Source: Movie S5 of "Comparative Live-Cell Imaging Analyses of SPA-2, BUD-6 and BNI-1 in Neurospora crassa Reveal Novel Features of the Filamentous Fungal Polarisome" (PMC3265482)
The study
The authors film GFP-tagged polarity proteins (SPA-2, BUD-6, BNI-1) in the filamentous fungus Neurospora crassa at many stages of development, and study deletion mutants.

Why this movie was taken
It belongs to the wounding assays, in which hyphae are physically injured and the septum (cross-wall with a central pore) nearest the severed end is filmed. Such injury is known to trigger plugging of the pore by an organelle called the Woronin body, and regrowth from the septum. The strain expresses BUD-6-GFP from the ccg-1 promoter, with native bud-6 still present. Three panels show the same field: top, BUD-6-GFP; middle, FM4-64, a lipophilic dye for plasma and organelle membranes; bottom, transmitted-light phase contrast. The frames are concatenated z-stacks, so successive frames can differ in focal depth as well as time. Frame interval, z-step and time after injury are not given. Scale bar 5 µm.

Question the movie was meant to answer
Does the distribution of BUD-6 and of FM4-64-stained material at the septum change after injury, and if so, where?

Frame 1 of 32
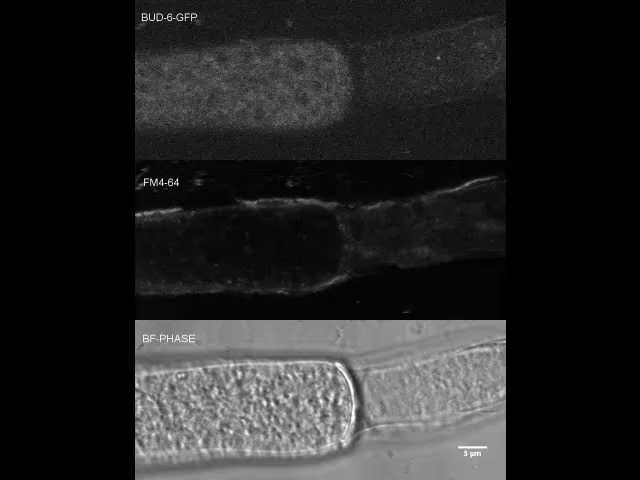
A Neurospora hypha is a chain of compartments sharing cytoplasm through a central pore in each septum, and turgor drives that cytoplasm toward growing tips. Cutting the hypha could drain the whole chain, so in ascomycetes like this one a Woronin body plugs the pore nearest the wound, and the surviving compartment can later regrow from the septum. BUD-6 belongs to the polarisome, which in yeast helps the formin BNI-1 nucleate actin cables. The experiment asks whether BUD-6 and FM4-64-stained membrane relocate to the septum after injury.

Here the septum already separates a living compartment from a damaged one. The intact side is plump, coarsely granular and full of BUD-6-GFP. The severed side is narrower and keeps finer granules, but its GFP-channel haze is only about 40% of the living cytoplasm's, part of which may be autofluorescence. The septum bows toward the severed side, as expected if turgor now pushes from one direction only. The pore is therefore probably sealed, although no Woronin body is resolved.

BUD-6 is still diffuse in the cytoplasm, excluded from dark patches that are probably nuclei, vacuoles or other organelles, with no clear build-up at the septum. FM4-64 outlines the lateral plasma membrane but marks the septum only faintly, and hazily stains what are probably membranes of the severed compartment. Polarity has not visibly been re-established in this focal plane.

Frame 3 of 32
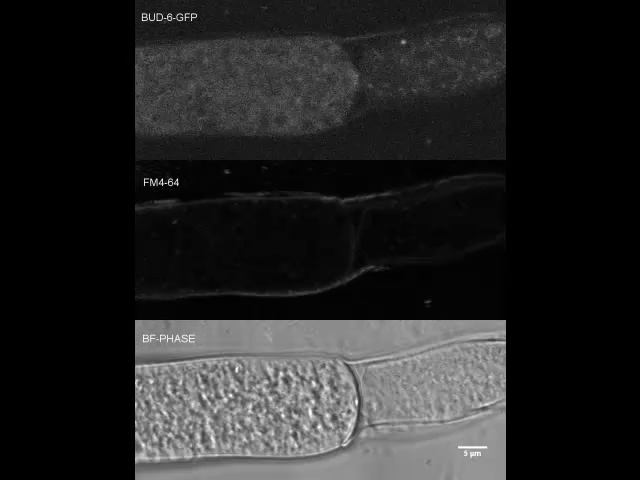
The intact compartment still holds its turgor and BUD-6 against the septum, and the cross-wall keeps bowing toward the severed side. Most of the change here probably reflects a deeper optical section rather than elapsed time, since the septum's phase contrast reverses while its position holds. In this plane the living cytoplasm narrows to a blunt point at mid-septum, where the pore should lie. A small refractile body sits there on the living side, a candidate Woronin body, though its identity is unproven. BUD-6 is marginally brighter along this face, too weakly to call recruitment.

The severed compartment's plasma membrane has already pulled away from the cross-wall. One plane back, FM4-64 traced it as a second line facing most of the septum across a dark gap of roughly 1.5 µm. Here the two lines touch near mid-septum and diverge toward both side walls, and phase shows a matching clear wedge. Loss of turgor and shrinkage of the damaged protoplast would explain this.

That protoplast keeps granular content and scattered GFP-channel specks, perhaps aggregated BUD-6 or autofluorescent debris.

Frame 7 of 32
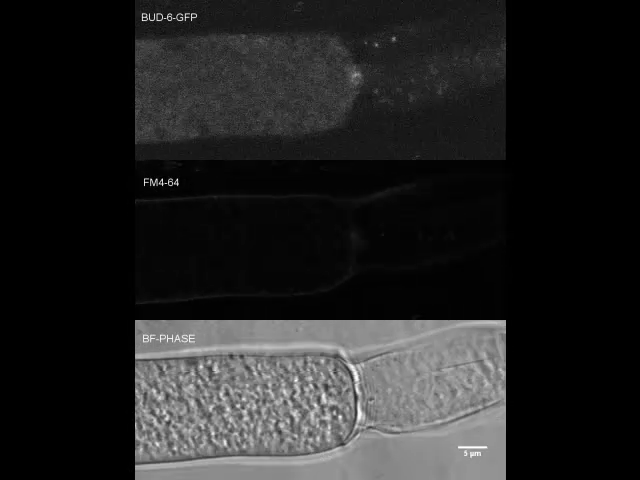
BUD-6 is concentrated at the centre of the septum, where the pore should lie, while remaining dilute along the rest of the cross-wall. The patch is a compact plate a few micrometres long against the living face, then becomes smaller and rounder, with a dimmer core in the current plane. Changing wall contrast shows the focus is still moving, so this probably follows one pore-associated structure through depth. The absence I noted earlier may simply reflect planes that missed the pore, so recruitment after injury is not yet proven.

FM4-64-stained material also thickens at mid-septum. A small ring-like body briefly comes into view on its severed side, beside a refractile speck, and only haze remains now. It may be a vesicle or membrane debris lodged at the pore.

BUD-6 could be helping organise actin there for repair or regrowth, but might also be retained from septum formation. No outgrowth is visible, and the living compartment remains full and bowed.

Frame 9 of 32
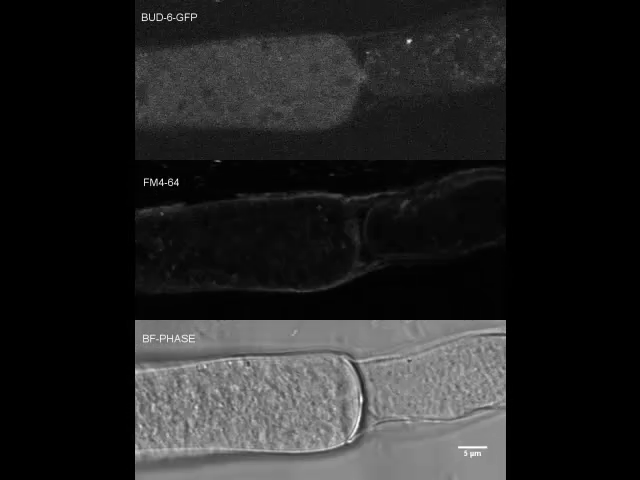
The living compartment's cytoplasm has become much finer-grained. Its coarse phase granules, present at every earlier depth, give way to a smoother texture with about 40% less contrast, while the severed contents hardly change. This is therefore probably a real change over time, perhaps swollen organelles or vacuoles returning toward normal size after injury, though nothing here identifies the granules. The abrupt change in wall contrast and outline marks a new z-stack; its delay is unknown.

The severed compartment remains bounded by its own membrane, which FM4-64 traces as a curved line across a dark gap of about 1.4 µm from the septum. The gap is no wider than before, so the retraction is not visibly progressing. Shrinkage after turgor loss probably explains it; resealing is possible but unproven.

On the living side, FM4-64 now stains the interior more strongly relative to the plasma membrane, including small specks, as expected from endocytic uptake of the dye. Stained material also forms a broader, hazy thickening against mid-septum, perhaps membrane gathering for repair. BUD-6 first fades as focus leaves the pore, then returns as a weak central point at the top of the new stack. The living compartment stays full and bowed, without outgrowth.

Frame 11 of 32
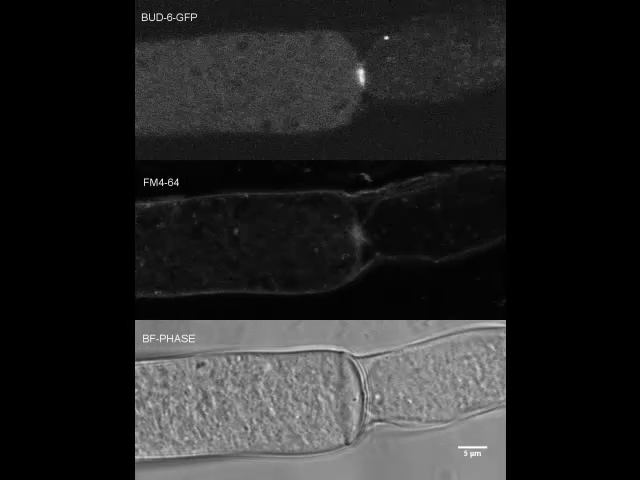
BUD-6 is densely packed around the presumed pore, forming a plate about 2.6 µm long while the rest of the septum stays unmarked. Its sharp rise comes as focus returns to the pore, so depth explains the weak point seen a moment ago. Depth does not explain everything, though: the plate now reaches nearly six times the cytoplasmic level, against about 4.6 times in the brightest plane of the first stack. A lasting pore-centred assembly is therefore probably also gaining BUD-6 after injury.

FM4-64-stained material coincides with the plate but looks more diffuse and spreads onto the severed side. The retracted membrane there now slopes in toward mid-septum, leaving dark gaps above and below, so the shrunken protoplast probably remains attached at the pore. The haze could be vesicles delivered for repair or membrane from both compartments piled up at the plug.

The small refractile body reappears on the living side near the pore, keeping a Woronin body plausible but unproven. The living compartment stays full, with no outgrowth.

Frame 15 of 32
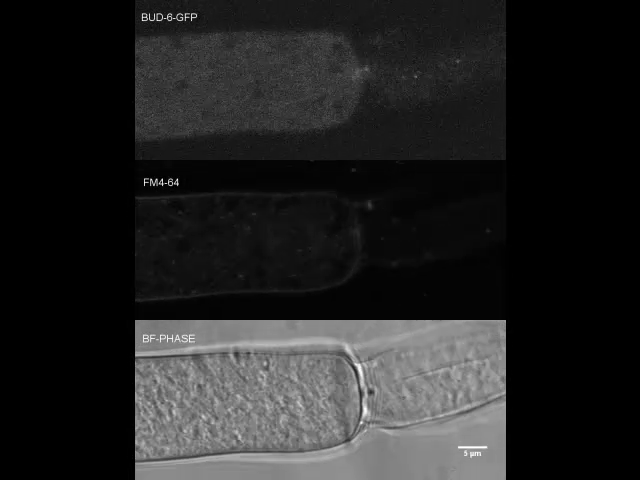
The living compartment has gathered more BUD-6 at the presumed pore since the first stack. Summed over depth, the excess above cytoplasm is about 1.8 times larger, and its brightest plane reaches six times the cytoplasm. The fading here still reflects focus passing through the structure: the plate first breaks into a rounder cluster with a dimmer core, then dwindles to a faint trace reaching slightly past the septum, while wall contrast changes steadily. BUD-6 may thus form a growing collar around the pore or its plug. In other work, endocytic actin patches likewise gather at the plugged septum of injured Neurospora hyphae before a new tip emerges (PMC12387980).

FM4-64-stained material follows a similar course through depth. A small ring-like body again appears on the severed side of mid-septum as the haze peaks, suggesting a persistent vesicle or membrane remnant lodged at the pore rather than one passing by.

Two refractile bodies flank the septum, one on its living face and one on the severed side. The second turns from bright to dark as focus moves, exactly as in the first stack, so nothing has crossed the pore. The living-face body remains the candidate plug. The septum stays bowed, without outgrowth.

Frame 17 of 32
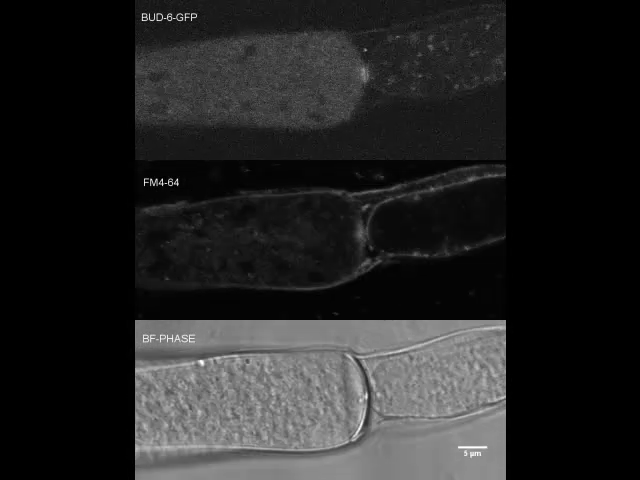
The severed compartment now looks like a sealed, shrunken protoplast. Its FM4-64-stained membrane forms a smooth dome facing the septum and has also pulled away from one side wall, leaving stained strands, probably membrane remnants, in the gap and at the septal corners. The granular interior excludes almost all FM4-64, whereas the living compartment has hazy internal staining. A torn membrane should let dye reach the organelles, so resealing is now more likely, probably with little endocytosis. The abrupt change in outline and focus suggests a new stack, so neither speed nor delay can be read. My suggestion that the protoplast stays attached at the pore weakens, because a dark gap separates most of the dome from the septum here.

BUD-6 again forms a compact plate at the presumed pore, overlapping FM4-64-stained material on the living face, so the assembly recurs in a third stack. The severed side's GFP-channel specks, some ring-like, could be trapped BUD-6 or autofluorescent organelles. No outgrowth is visible.

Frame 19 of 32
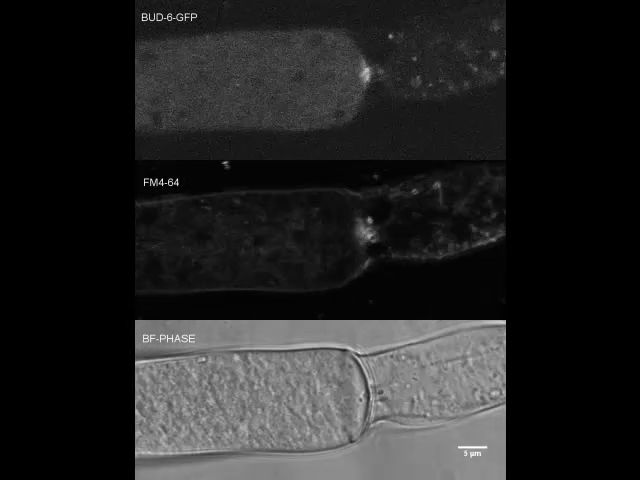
The severed compartment is now taking up FM4-64. Its smooth dome gives way to patchy internal staining and bright puncta, which the previous stack did not show at the same depth, so a grazing section cannot explain it. The dye has probably crossed a failing membrane and reached the old organelles. The planes just before still had a dark interior, so the damage is either very recent or reached the deeper contents first. The GFP-channel haze here is also dimmer than in the previous stack, consistent with leakage, although bleaching could contribute. Lasting resealing is therefore less likely.

The BUD-6 assembly at the presumed pore looks like a tight cluster on the living face, with a faint spur reaching into the severed side. It reaches about 4.7 times the cytoplasm, somewhat below the previous stack's best plane, so the assembly persists without gaining further brightness.

FM4-64-stained material is more elaborate than BUD-6. Its haze lies on the living side and is stronger relative to the plasma membrane than before, while small ring-like bodies cluster on the severed side, so vesicles or membrane remnants probably pile up around a plug. The haze also bridges part of the gap to the protoplast, which revives attachment at the pore. Refractile bodies sit on both sides of the septum at once. No outgrowth is visible.

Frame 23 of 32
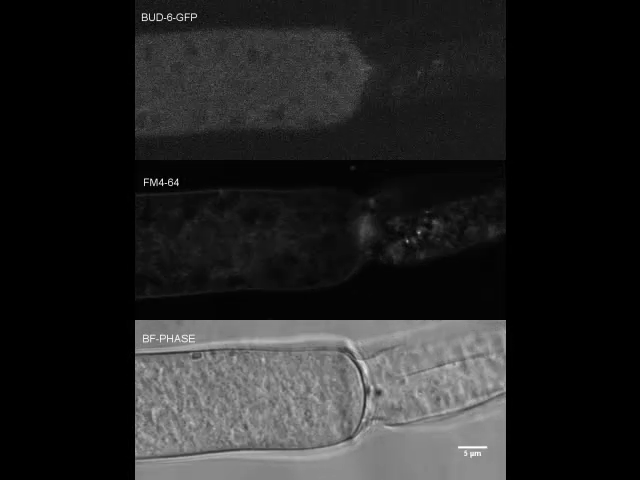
The severed compartment fills with FM4-64-stained puncta at every depth passed here, where the previous stack showed almost none. Dye has therefore probably reached its organelles through a failed membrane, rather than the section merely grazing a stained surface. The line in phase that runs along these contents has been present at this depth since the first stack, so it is most likely a crease in the old wall.

At the pore, FM4-64-stained material is now the heaviest so far, reaching over five times the lateral membrane signal against about 2.4 in the previous stack. A bright, round body about 1.3 µm across appears beside the pore and fades without a clear BUD-6 counterpart, so it is more likely a vesicle or membrane remnant than part of the polarisome assembly.

The living compartment's BUD-6 stays confined to the presumed pore: the cluster narrows to a point, then almost disappears as the focal plane passes beyond it, repeating the earlier stacks. The membrane haze outlasts it, so the pile probably extends deeper than the BUD-6 collar, although out-of-focus light could contribute. BUD-6 did not rise along with this extra membrane.

Two dark refractile bodies persist together, one on the septum and one just beyond it; the septal one is the better plug candidate. No outgrowth is visible.

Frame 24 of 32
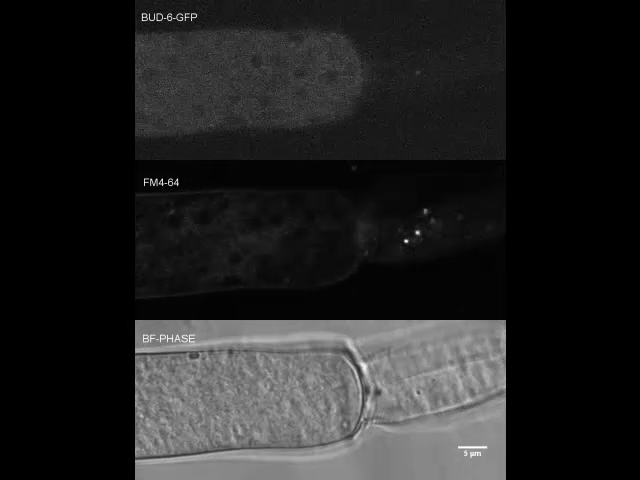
The living compartment keeps its full cytoplasmic BUD-6 right up to the bowed septum, but no pore cluster is left in this plane. Because the same fading closed earlier stacks, this probably means focus has passed the collar, not that BUD-6 dispersed. Rounded BUD-6-free organelles are scattered in the cytoplasm behind the septum. FM4-64-stained material dims to a weak patch across mid-septum.

The severed compartment loses its mottled FM4-64 staining between neighbouring frames, leaving mainly three bright puncta. Two hold their positions, so they are probably immobile organelles or membrane clumps near the edge of the stained contents. One coincides with both a GFP-channel speck and a dark round body in phase, while another equally bright punctum has no GFP-channel signal. Dye bleed-through is therefore unlikely, and that body probably carries trapped BUD-6 or is autofluorescent.

The two refractile bodies stay at the septum. A blocky body beneath the living compartment's side wall could be a cortical Woronin body, since Neurospora tethers these at the cell cortex rather than the pore (PMC2690989), but a crystal is also possible. No outgrowth is visible.

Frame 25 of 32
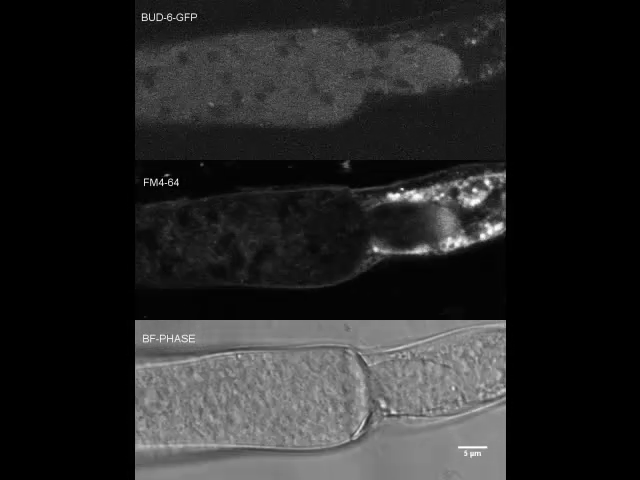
The living compartment has regrown: a new hypha extends from the septum inside the old wall of the severed compartment. BUD-6-filled cytoplasm now runs continuously across the septal plane into a rounded protrusion roughly 16 µm long, something depth alone cannot explain. The interval is unknown, so the start and rate of growth were missed. The broad cytoplasmic connection, at least 6 µm across, suggests that the central septum was remodelled, although the phase contrast still shows its outline.

FM4-64 grades into a bright crescent at the new tip, probably apical vesicles feeding wall and membrane growth, though old membrane compressed ahead could contribute. BUD-6 is also mildly enriched toward the tip, to about 1.7 times the level in the living compartment, but its pore plate is gone in this plane. The earlier collar may therefore have marked the site of repolarisation, but its fate is unseen.

The old contents are displaced around the protrusion as intensely FM4-64-stained membranes and vesicles, as expected if their membrane had failed. Some of these bodies carry GFP-channel specks while others equally bright do not, which favours trapped BUD-6 or autofluorescence over bleed-through.

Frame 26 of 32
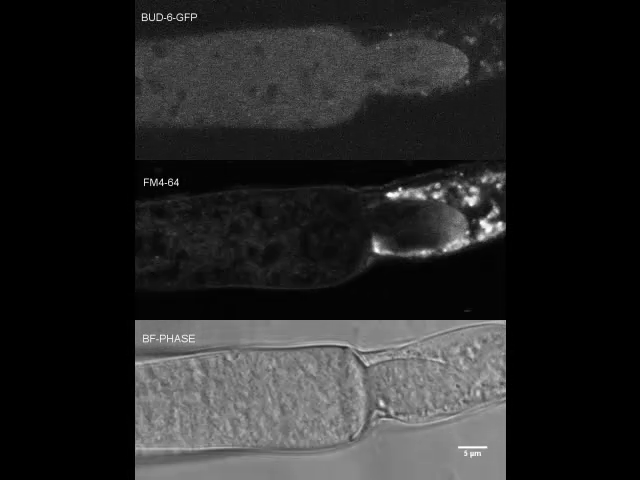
The regrowing hypha carries BUD-6 as a thin crescent along its apex, close to twice the level in the living compartment and about 1.6 times that of its own shaft. BUD-6 is thus probably helping to organise the new tip, though far less densely than in the earlier pore plate.

The hypha also shows a boundary of its own. A sharp line in phase arches from the septal corner along its flank, as expected if the living compartment is laying down new wall inside the old one. Its tip lies about 1.2 µm further from the septum and forms a smoother dome, which fits continued growth. Wall contrast has also changed, so a more median section could explain both.

FM4-64 no longer forms a dense apical crescent but grades smoothly back from the tip, suggesting a broad apical vesicle supply, of which the earlier crescent was probably an off-centre slice.

A bright FM4-64 wedge sits at the base of the new hypha beside the refractile bodies. It could be the old membrane pile and plug material pushed aside. The severed compartment's stained debris stays crowded around the tip and flanks.

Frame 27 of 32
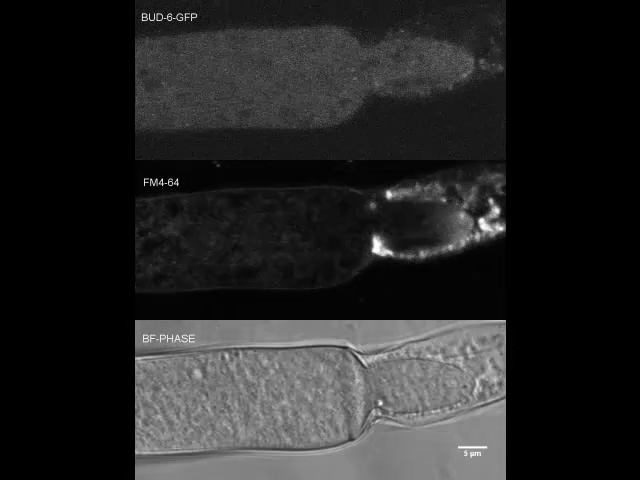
The regrowing hypha is now enclosed by a continuous boundary in phase, running along both flanks and round most of its apex. This strengthens the case for a distinct new hypha with its own surface, probably including new wall, inside the old one. Its tip is more tapered and lies about 1 µm further out. Because the septum's contrast and the surrounding debris changed together, a different depth explains this at least as well as growth.

FM4-64 stays graded toward the apex in this plane too, supporting an apical vesicle supply, although glare from the adjacent debris could contribute. BUD-6 keeps its apical enrichment, about 1.6 to 1.8 times the level in the living compartment, but as a rim broken into spots. Polarity proteins are therefore still at the growing end, without a plate as dense as the one at the pore.

At the base, a small round FM4-64 body now appears opposite the persistent bright wedge. Together they may be remnants of the old pore-centred membrane pile, pushed aside by the outgrowth. The septal outline persists between them, so how far the cross-wall itself has opened remains uncertain.

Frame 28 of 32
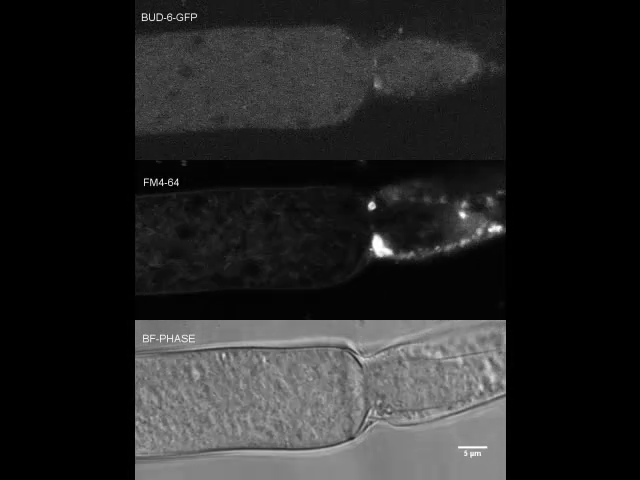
The regrowing hypha has replaced the BUD-6 plate at the centre of the septum with open cytoplasm. This plane lies at about the depth where the previous stack showed the pore cluster, so the loss is real rather than a matter of focus. BUD-6 remains only at the base, as a focus at the edge of the bright FM4-64 wedge and a faint thread further across the septal plane. These could be remnants of the collar pushed to the rim of the opening, or BUD-6 newly placed there. The wedge was equally bright a plane earlier without any such focus, and the thread lies where FM4-64 is faint, so bleed-through explains them poorly. The FM4-64 body opposite the wedge sharpens into a ring-like vesicle without a clear BUD-6 counterpart, and small refractile bodies cluster near the wedge.

The tip reaches about 1.4 µm further and keeps its BUD-6 crescent, about 1.5 times the shaft, while the apical FM4-64 gradient is dimmer. Depth could explain both shifts. The phase line along one flank now continues straight past the tip, so here it is the old wall crease seen before regrowth rather than new wall.

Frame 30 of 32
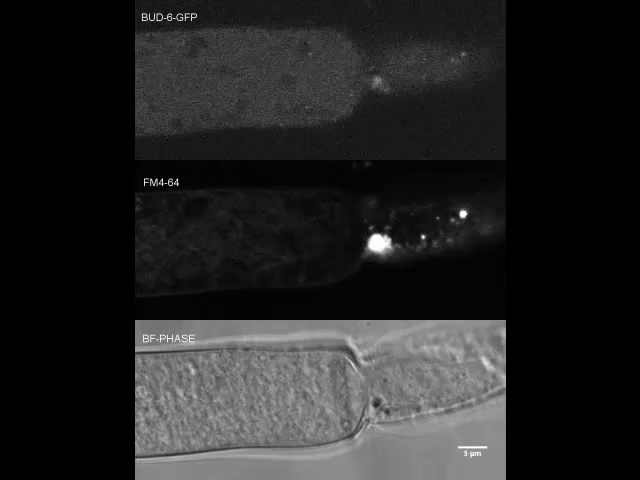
The regrowing hypha is probably unchanged here. Focus is passing toward its upper or lower surface, so its BUD-6-filled cytoplasm dims and narrows and its apical FM4-64 gradient disappears without meaning that growth has stopped or reversed. In this plane a dark gap separates that cytoplasm from the living compartment. The septum has therefore probably opened only over part of its depth, leaving a rim of cross-wall around the neck of the new hypha.

The basal FM4-64 wedge becomes a rounded mass about 4 µm across with small vesicles on its margin, matching dark refractile bodies in phase. It is probably old plug and membrane material pushed against the wall. The BUD-6-GFP focus sits within one side of this mass, only about 2 µm across, peaking near four times the cytoplasm and then weakening while the dye stays saturated. A collar remnant, trapped BUD-6 or an autofluorescent body all remain possible; bleed-through alone should have followed the whole mass, although dye saturation limits that test. The septal thread has vanished. Near the tip, a GFP-channel speck likewise matches a bright FM4-64 body.

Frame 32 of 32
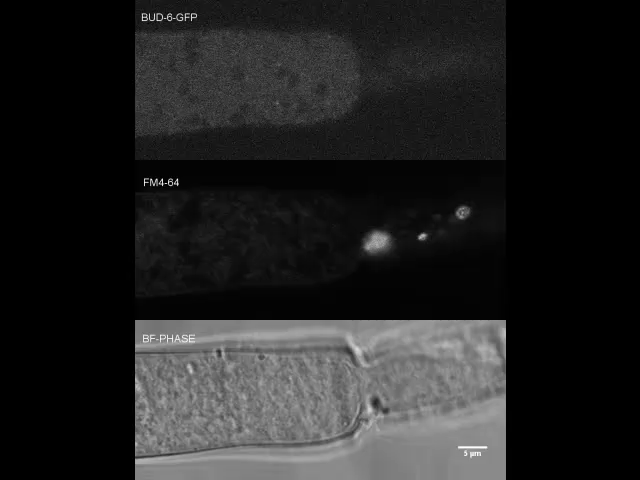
The regrowing hypha is probably unchanged, as focus is now leaving it: its BUD-6 dims to a haze while the living compartment stays full and its rounded end looks closed. This again suggests that the new hypha passes through only part of the septum's depth.

The FM4-64 mass at the base stays bright after its GFP-channel focus fades, and the distal body likewise loses its matching speck. Bleed-through is therefore a poor explanation for either, although saturated dye signal limits the comparison; a collar remnant, trapped BUD-6 or autofluorescence at a particular depth remains possible. The distal body now shows a stained rim with internal specks, like a vacuole holding membrane fragments, but defocus can produce similar rings. Small refractile bodies along the living compartment's side wall could be cortical Woronin bodies or crystals.

Overall, BUD-6 and FM4-64-stained material concentrated around the presumed pore before visible outgrowth. BUD-6 there nearly doubled between the first two stacks, and membrane built up further by the third. Afterwards the plate was gone, BUD-6 formed a modest crescent at the new tip, and membrane debris remained beside the neck. Whether injury started the accumulation remains unproven without a pre-injury view.

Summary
Neurospora hyphal compartments share cytoplasm through septal pores. Sealing the pore nearest a wound preserves turgor, and the surviving compartment can then regrow. The movie is four z-stacks of eight planes (frames 1–8, 9–16, 17–24, 25–32) without stated timing, so comparing matching depths gives the order of events but not their rate.

From frame 1 the living compartment stays full of BUD-6-GFP and its septum bows toward the severed side, so the pore is probably already sealed, although no Woronin body is identified. The severed compartment's membrane has already retracted from the septum in frame 2. In the first three stacks BUD-6 forms a compact assembly, 2–3 µm across, at mid-septum, where the pore should lie. Summed over depth it rises about 1.8-fold from the first stack to the second, then eases somewhat in the third. FM4-64-stained material gathers there too and builds up most by the third. The living cytoplasm also turns from coarsely granular to smooth between frames 8 and 9, and from frame 19 FM4-64 fills the severed contents.

Between frames 24 and 25 comes the largest change: a new hypha, roughly 16–20 µm long, now extends from the septum inside the old wall. It has graded apical FM4-64 and a modest BUD-6 crescent (frames 25–28). Its later fading (frames 30–32) is probably loss of focus.

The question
Yes for change after injury; its start is not shown. BUD-6 is concentrated at the centre of the septum, at the presumed pore, with little along the rest of the cross-wall, and the amount there increases between the first and second stacks. FM4-64-stained material accumulates at the same place, extending to both sides, and increases most by frames 19–22. Once the new hypha is present, the BUD-6 plate is absent even at the depth where it lay before, leaving a focus and a faint thread beside the neck (frames 28–30), while BUD-6 is modestly enriched at the new tip. Strongly stained membrane lies beside the neck and around the hypha (frames 25–32). Whether injury started the BUD-6 accumulation is not shown, because there is no pre-injury view. BUD-6 also stays at newly built septa in another recording from this study, so some could be left from septum formation.

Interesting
1. BUD-6 seems to move its main concentration from the pore plate, four to six times the cytoplasm, to an apical crescent less than twice it (frames 26–28). Another regrowth recording from this study also shows an apical crescent, but there BUD-6 persists on the septum's living face after outgrowth. Transfer of the same molecules, fresh recruitment, or masking by overexpressed cytoplasmic BUD-6 cannot be told apart. Photoconvertible BUD-6 at its native locus, plus regrowth in a bud-6 deletion, would test this. Endocytic actin patches follow a similar route, from plugged septum to apical cap (PMC12387980).

2. The new hypha is broad at the septal plane, yet a gap appears at other depths (frames 25, 30, 32). The septum may open locally, leaving a rim; I am moderately confident. Chitin staining with three-dimensional reconstruction or electron microscopy could show whether the wall is digested, torn or pushed aside.

3. The severed contents exclude most FM4-64 through the second stack and in frames 17–18, but at matching depths they are full of stained puncta from frame 19, before any outgrowth is seen. The damaged protoplast may reseal temporarily, then fail, and growth may follow that failure. Longer dye exposure could contribute. A membrane-impermeant dye with continuous filming would test it.

